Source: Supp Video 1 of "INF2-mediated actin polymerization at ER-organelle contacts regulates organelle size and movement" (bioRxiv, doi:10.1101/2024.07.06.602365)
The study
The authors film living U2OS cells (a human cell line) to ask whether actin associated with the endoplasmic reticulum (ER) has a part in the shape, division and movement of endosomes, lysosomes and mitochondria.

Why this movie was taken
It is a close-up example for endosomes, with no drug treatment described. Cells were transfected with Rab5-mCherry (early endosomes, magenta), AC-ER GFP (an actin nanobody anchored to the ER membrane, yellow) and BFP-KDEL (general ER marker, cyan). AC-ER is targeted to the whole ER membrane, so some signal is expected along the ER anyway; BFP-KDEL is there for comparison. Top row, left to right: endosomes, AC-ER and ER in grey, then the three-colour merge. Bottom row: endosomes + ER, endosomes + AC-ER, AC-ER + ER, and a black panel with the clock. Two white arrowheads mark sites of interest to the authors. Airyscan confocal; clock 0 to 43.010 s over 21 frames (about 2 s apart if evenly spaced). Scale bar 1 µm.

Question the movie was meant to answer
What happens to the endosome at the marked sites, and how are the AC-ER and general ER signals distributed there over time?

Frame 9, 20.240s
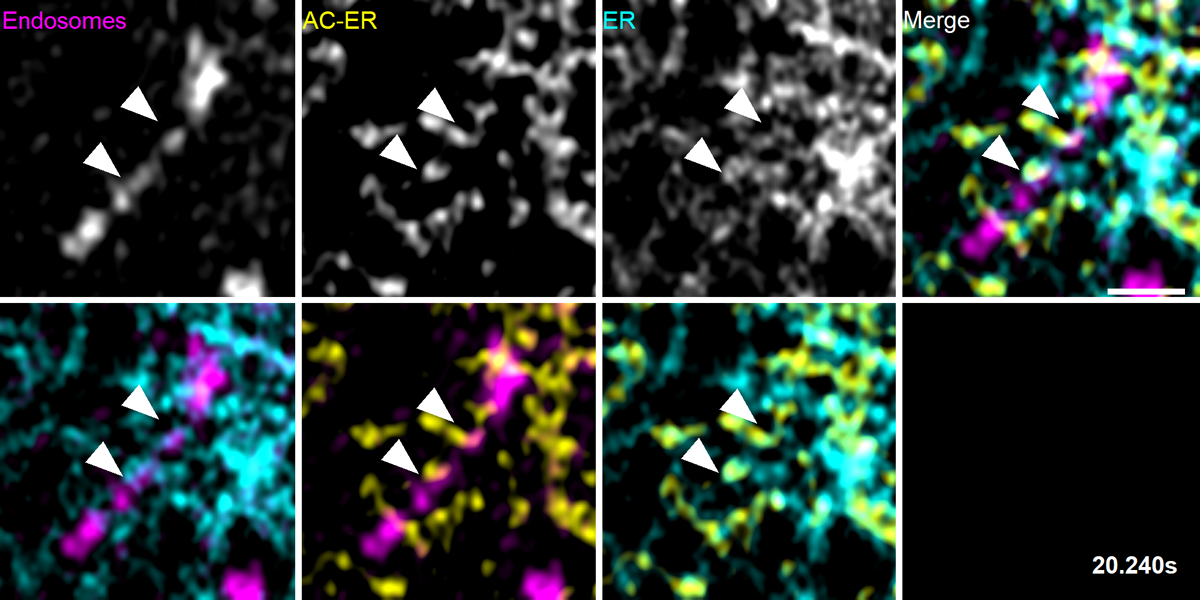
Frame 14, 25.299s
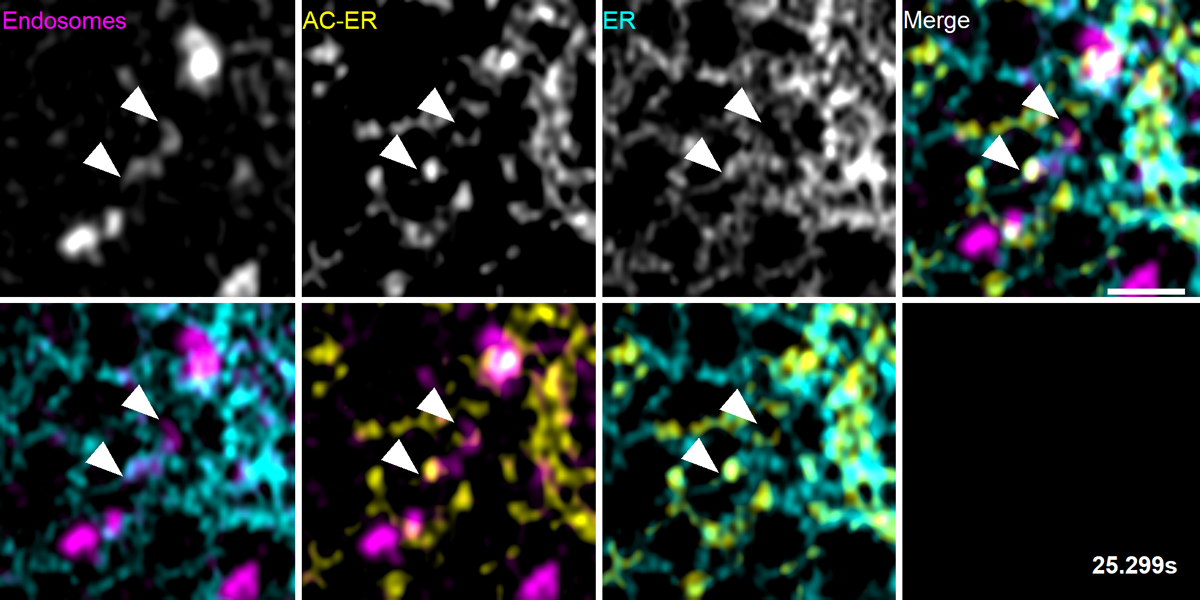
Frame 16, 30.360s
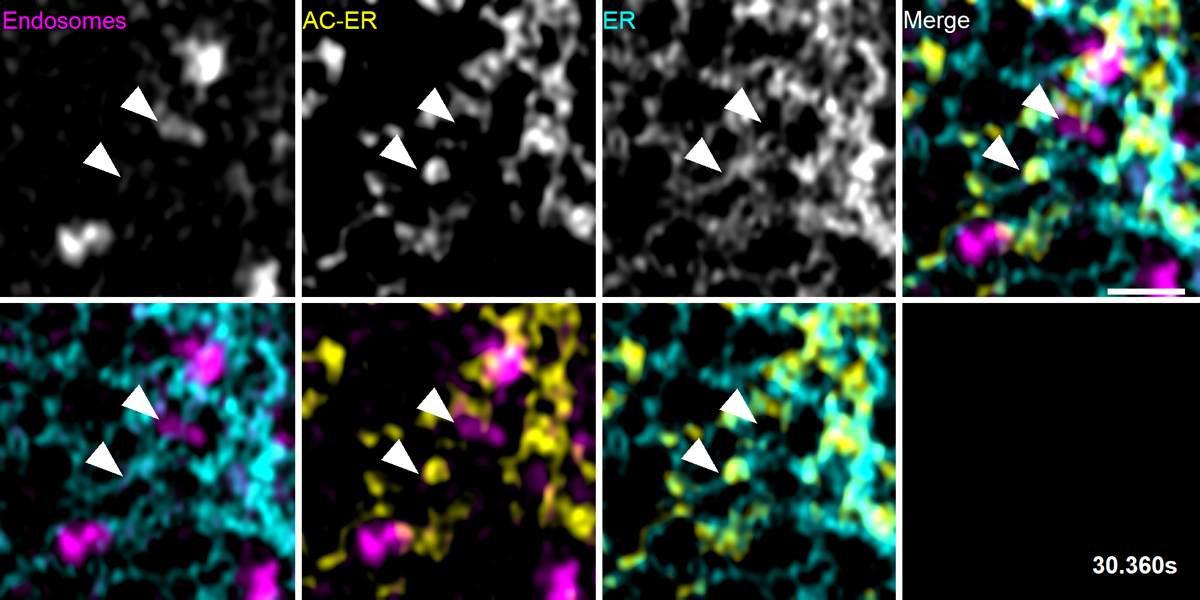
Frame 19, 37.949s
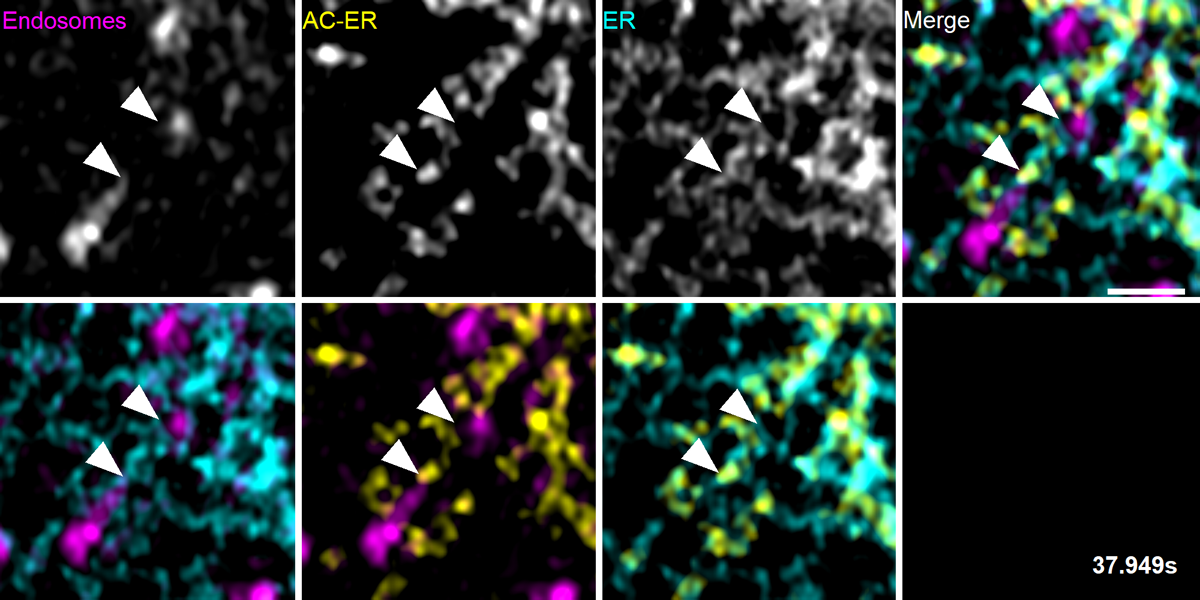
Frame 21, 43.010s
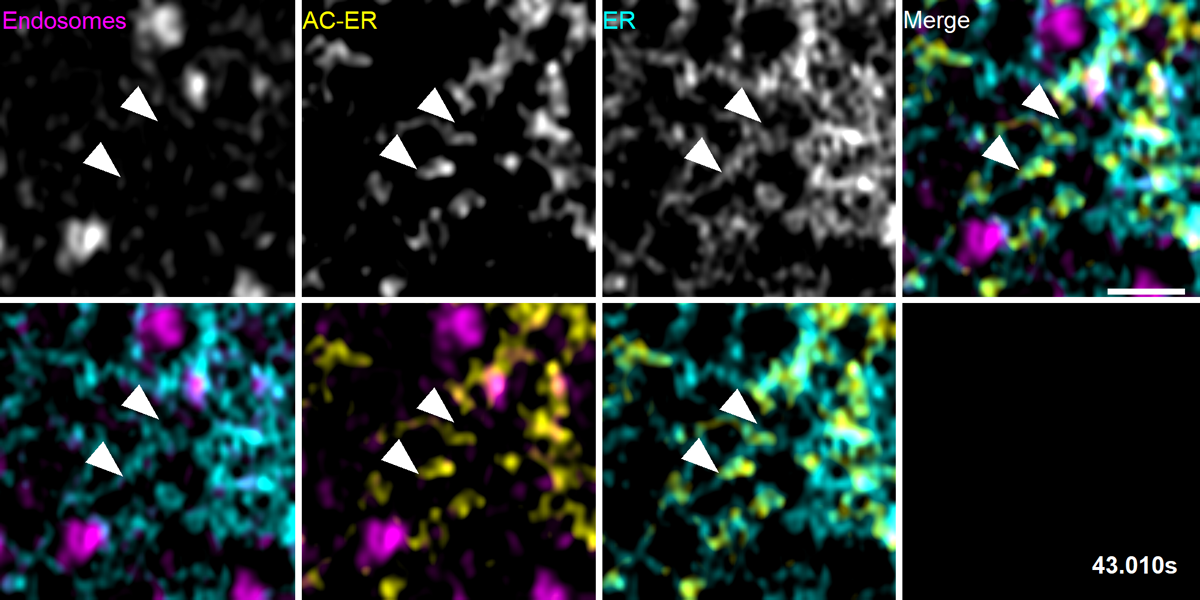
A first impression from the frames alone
The AC-ER spot outlives the apparent endosome cut and stays with the ER. Seen: AC-ER becomes a compact bright spot at 25.3 s, when the tubule loses its links. It is still bright at 40.5 s and elongated at 43.0 s, about 18 s later, with little or no Rab5 on it for most of that time. The middle fragment leaves without it. Known: AC-ER is tied to ER membrane, so the spot must be ER. Inference: scission-associated ER-linked actin may be a lasting ER platform that is reused, not a structure assembled for one cut and then dismantled. The spot is also a local BFP-KDEL peak for most of this time, so a stable dense ER junction is a strong alternative.

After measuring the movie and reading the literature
ER-actin probe spot stays after endosome leaves
At one of two endosome break sites in one movie, a bright spot of an ER-anchored actin probe outlasted the break by at least 18 seconds, but probe spots that never touched an endosome were just as likely to last, so the spot may simply belong to the ER.

Tests that cannot be run here come first: no ER-anchored GFP without nanobody, independent actin label or post-fission inhibition is available, so whether the lasting spot is actin is untested. The lifetime test that could be run went against a fission-specific platform.

What is seen, at 1 of 2 marked sites in 1 movie: a Rab5 tubule breaks between 22.8 and 25.3 s. After removal of repeated frames and correction of panel offsets, AC-ER at the lower site is weak for 10 s (27-59), builds from 12.7 s, and stays at 177-241 from 25.3 s to the end at 43.0 s. Before the break it sits at a Rab5 dip in the tubule. Two frames after, Rab5 there is at background, and the middle fragment has left without the spot. Drift, bleaching and saturation do not explain it. Eighteen seconds is a lower limit.

At 37.9 s the lower remnant extends a Rab5 tubule back until its tip meets the spot, and withdraws by the next frame. One frame is a lead, not evidence of reuse.

Arrival looks local: AC-ER rises 4.6-fold against 1.3-fold for KDEL, and 0 of 95 other discs rise as much, though the site was picked after the fact. Persistence does not look special: AC-ER tracks last 8 or more frames in 2 of 56 cases that approach Rab5 and in 4 of 119 that never do. KDEL is at the site throughout; the spot meets a KDEL peak in 5 of 8 frames, misses in 3, and its AC-ER/KDEL ratio is ordinary. The favoured reading, inferred, is a patch on an ER node that stays because the probe is tied to the ER.

It does not generalise. The upper break has only a weaker, fluctuating patch in the gap. The lysosome movie shows a brief diffuse signal, and the mitochondrial site keeps mesh-like AC-ER for about 24 s, matched by 17% of random discs: 0 of 2 convincing.

Fig 1A and Supp Fig 1A show this endosome up to the first frame after the cut, spot included; the text discusses accumulation before fission. The Coronin 1C paper already reports actin staying at the bud neck after fission, on the vacuole side. What remains new is one ER-anchored spot left clear of Rab5, and one tubule return.

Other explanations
1. Scission-linked ER-actin persisting as a platform, about 17%. For: builds about 10 s before the cut at the thinnest Rab5 point; largest rise of 96 discs; one Rab5 tubule returns to it. Against: lasting spots are as frequent away from Rab5; second site has only a weak fluctuating patch; lysosome movie negative; return is 1 frame.
2. Chance movement of an AC-ER-bright ER junction into the site, about 12%. For: patches are scattered and the ER moves. Against: 0 of 95 discs match the rise.
3. Nanobody clustering or actin stabilisation by the probe as main cause, about 3%. No ER-GFP control without nanobody is shown in the movies or figures I opened.
4. Artefact (frozen frames, drift, bleaching, saturation, offset), below 1% for the spot; Airyscan processing may sharpen its shape.

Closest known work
Nearest: PMC9274145 (opened), Coronin 1C, COS-7 late endosomes at 2-s intervals. Actin, ARP3 and COR1C form a punctum at the bud neck before, during and after fission and rarely leave with the bud. Same: actin-probe spot stays while the fragment leaves. Differs: there it remains on the vacuole side in the post-fission frame. What is left as new: one ER-anchored spot clear of Rab5 (0.3-0.9 um) for most of 18 s, and one tubule return.
PMC9725753 (opened): cites Abrisch 2020 for ER-defined mitochondrial hot spots of repeated fission and fusion; same reuse idea, other organelle. Abrisch itself not opened.
PMC11245118 (opened): the source preprint.
PMC5412567 (opened by keyword): ER contacts in endosomal tubule fission; no post-fission lifetime found.
PMC5056443 (search abstract only): actin cycling on mitochondria.

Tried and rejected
Frozen frames as the cause of persistence: only frames 10-13, removed. Drift, bleaching, saturation: rejected. Misregistration: corrected. My own first reading that the upper site loses AC-ER at once: withdrawn, because tracing the tubule showed a weaker patch in the true gap. My first wording that KDEL hardly changes: corrected to a 1.3-fold rise. Overlapping-disc ranks (1-3%) counted the site's own neighbours; replaced by 95 non-overlapping discs. Longer lifetime near Rab5: tested, not found. Movies 4-10 not opened: captions list organelle channels only.

